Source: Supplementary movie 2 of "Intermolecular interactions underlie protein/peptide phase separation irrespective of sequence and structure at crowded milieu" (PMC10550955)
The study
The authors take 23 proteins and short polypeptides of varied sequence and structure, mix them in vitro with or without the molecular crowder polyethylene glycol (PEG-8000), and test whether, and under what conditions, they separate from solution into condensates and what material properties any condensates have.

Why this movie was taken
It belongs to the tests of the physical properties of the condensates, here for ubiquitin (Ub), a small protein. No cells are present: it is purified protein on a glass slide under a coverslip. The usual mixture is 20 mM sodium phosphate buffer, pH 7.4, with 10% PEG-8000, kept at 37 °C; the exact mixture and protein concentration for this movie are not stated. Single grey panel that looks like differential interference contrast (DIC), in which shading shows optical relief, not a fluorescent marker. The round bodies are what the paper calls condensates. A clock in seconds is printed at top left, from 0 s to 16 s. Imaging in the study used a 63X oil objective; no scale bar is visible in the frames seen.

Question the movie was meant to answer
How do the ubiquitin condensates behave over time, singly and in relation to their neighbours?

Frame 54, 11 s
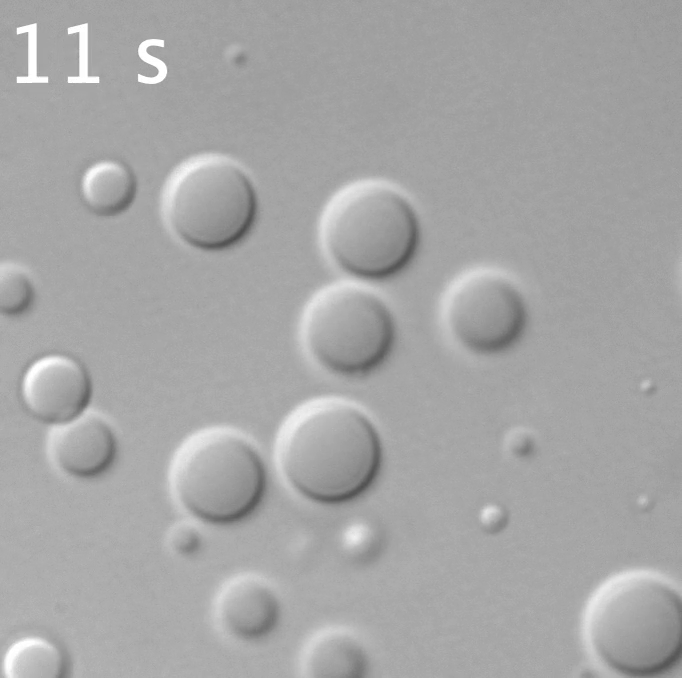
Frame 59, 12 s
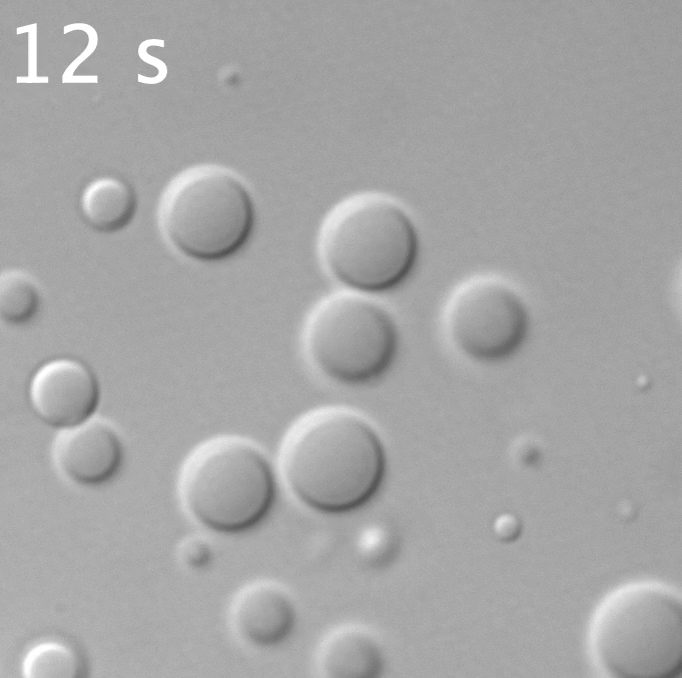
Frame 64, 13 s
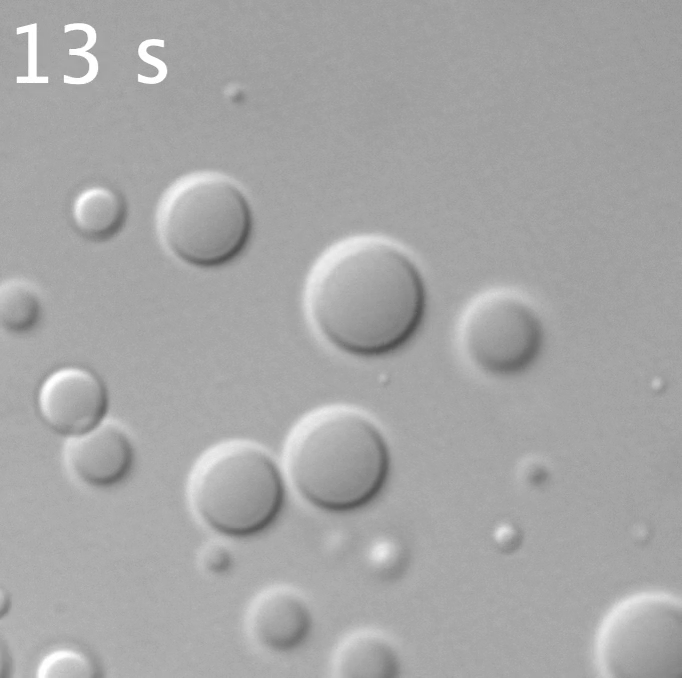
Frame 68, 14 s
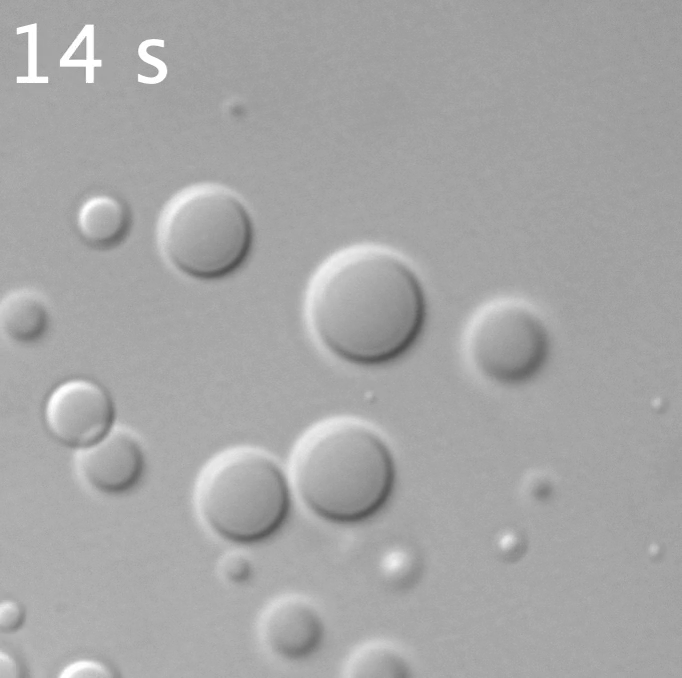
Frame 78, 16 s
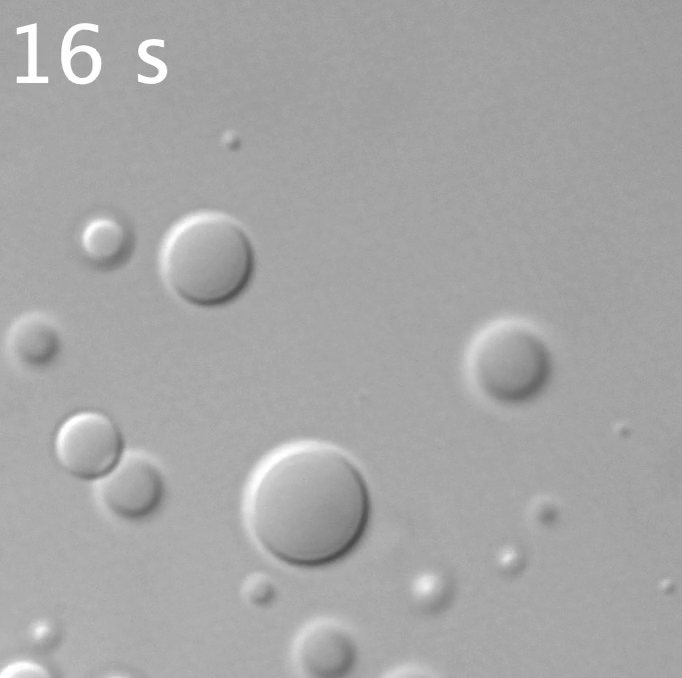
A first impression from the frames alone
A large, sharp, settled ubiquitin condensate disappears whole within one clock step. Seen: the droplet formed by 13 s is round and sharp at 13, 14 and 15 s. At 16 s it is absent, with no outline, blur, fragment or rim in its place. The new central droplet matches the volume and centre of mass of its own two parents, and other neighbours have not grown. Neighbours continue at about their usual drift, with no obvious kick. Known: liquid droplets can wet glass or merge with an existing wetting layer. Inference: it probably joined a dense film on one glass surface, or dense phase at another depth. Very fast dissolution or removal in depth is less likely. Loss to a surface would be a second fate for the dense phase besides droplet-droplet fusion, and would bias coarsening and size measurements.

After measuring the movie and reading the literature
A large ubiquitin droplet vanishes between snapshots
In the ubiquitin movie one large, sharply focused droplet is present at 15 s and gone at 16 s without having joined any droplet in view (a second, at the edge of the picture, probably did the same); where its protein went cannot be seen, but merging with protein on the glass is the likeliest guess.

The key test for the proposed cause, imaging the glass surfaces, cannot be made from this movie. What follows establishes a loss, not its mechanism.

The movie is offered as evidence that ubiquitin droplets are liquid and grow by fusion. It holds 17 distinct pictures one second apart. Droplet A, formed by fusion at 13 s, keeps a radius of 55.0 px and constant edge sharpness until 15 s. At 16 s its site is indistinguishable from empty background (0.75 grey levels of fine contrast, from 10.92). In the same second neighbours B and C fuse. Their volumes predict a radius of 57.8 px and 57.25 is measured; with A it would be 71.1, and the product also sits where B and C alone would put it. Two other fusions are predicted within 2%, so the test would have detected A. Other neighbours neither grew nor jumped. The observation is confirmed.

How general is it? One loss is secure. A second droplet, E, probably goes the same way at 13-14 s, but it lay at the frame edge and an outside partner, though it would have to be larger than any droplet seen, is not excluded. A third candidate, a defocused body at 1-2 s, was withdrawn: the body at the right edge shifted by 16 px in that step, against 4 before and 8 after, as expected if the two had fused. The albumin movie shows fusions but no unpaired loss. The lost droplets were the two largest of six fitted, but the chance of that is 1 in 15 and E survived 12 s at its size, so no size rule is claimed.

Constant size and focus argue against dissolution and slow sinking. Contact with dense phase already on glass is the likeliest explanation (inferred): the glass was acid-washed, and alpha-synuclein droplets in the same crowder are reported to fuse with surface-wetted condensates, reducing the number in solution. Against it, no film or rim is visible, background brightness does not change, and Ddx4 condensates avoid hydrophilic surfaces. An unseen body at another depth remains a serious rival, and a longer real gap at the last step, which has the largest drift, is possible.

The source paper mentions only growth by fusion, and the figures viewed, including the size distributions, do not show this event. The loss is therefore unreported, but its probable cause is a known kind of behaviour. The useful message is modest: droplet counts and sizes in this one movie are not governed by visible fusion alone.

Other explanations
1. Fusion with a large unseen dense body at another depth or, for E only, beyond the frame (about 0.25). For: droplets lie at several depths. Against: no edge or blur where A was; E's partner must exceed about 80 px radius. Grades into the leading reading if that body is a flat layer.
2. Removed images, a longer gap, or other editing or file fault (about 0.07). For: 1 s sampling; last step has the largest drift. Against: neighbours match at 0.99-1.00 and other droplets are continuous.
3. Sinking or floating out of focus (about 0.05). Against: edge score constant; other defocused bodies stay visible. The depth was not measured.
4. Dissolution (about 0.03). Against: constant radius for 3 s and unchanged neighbours.
5. Three-body fusion into D (<0.01): excluded by volume and position.

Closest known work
Nearest: PMC12661020 (opened at passages), alpha-synuclein with poly-lysine in 10% PEG-8000, DIC: droplets sediment, fuse with surface-wetted condensates and decline in solution. Same: PEG-8000 crowder, DIC, proposed sink. Different: protein, hours, visible wetted patches. Left as new: only that one ubiquitin droplet (probably two) goes completely in <=1 s with no visible outline.
PMC11145189 (opened at passages): condensate spreading and adhesion on glass as a known artefact; not ubiquitin.
PMC11919390 (opened at passages): Ddx4 condensates prefer hydrophobic surfaces; bears against easy wetting of clean glass.
PMC13507995 (opened at passages): crowded DNA droplets on BSA-coated glass; no such loss found.
Nine title/abstract searches found no report of ubiquitin droplets vanishing; this is a limited search.

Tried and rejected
Droplet A absorbed by D: rejected. Residual outline or brightness change: none; the slightly low noise at A (0.75) is probably compression. Third loss at 1-2 s: withdrawn after measuring the edge body. Size threshold: dropped. Flow kick: no radial pattern among four neighbours, resolution a few pixels. E's fit at 13 s (r 59) is unreliable at the border. The surface film could not be tested.

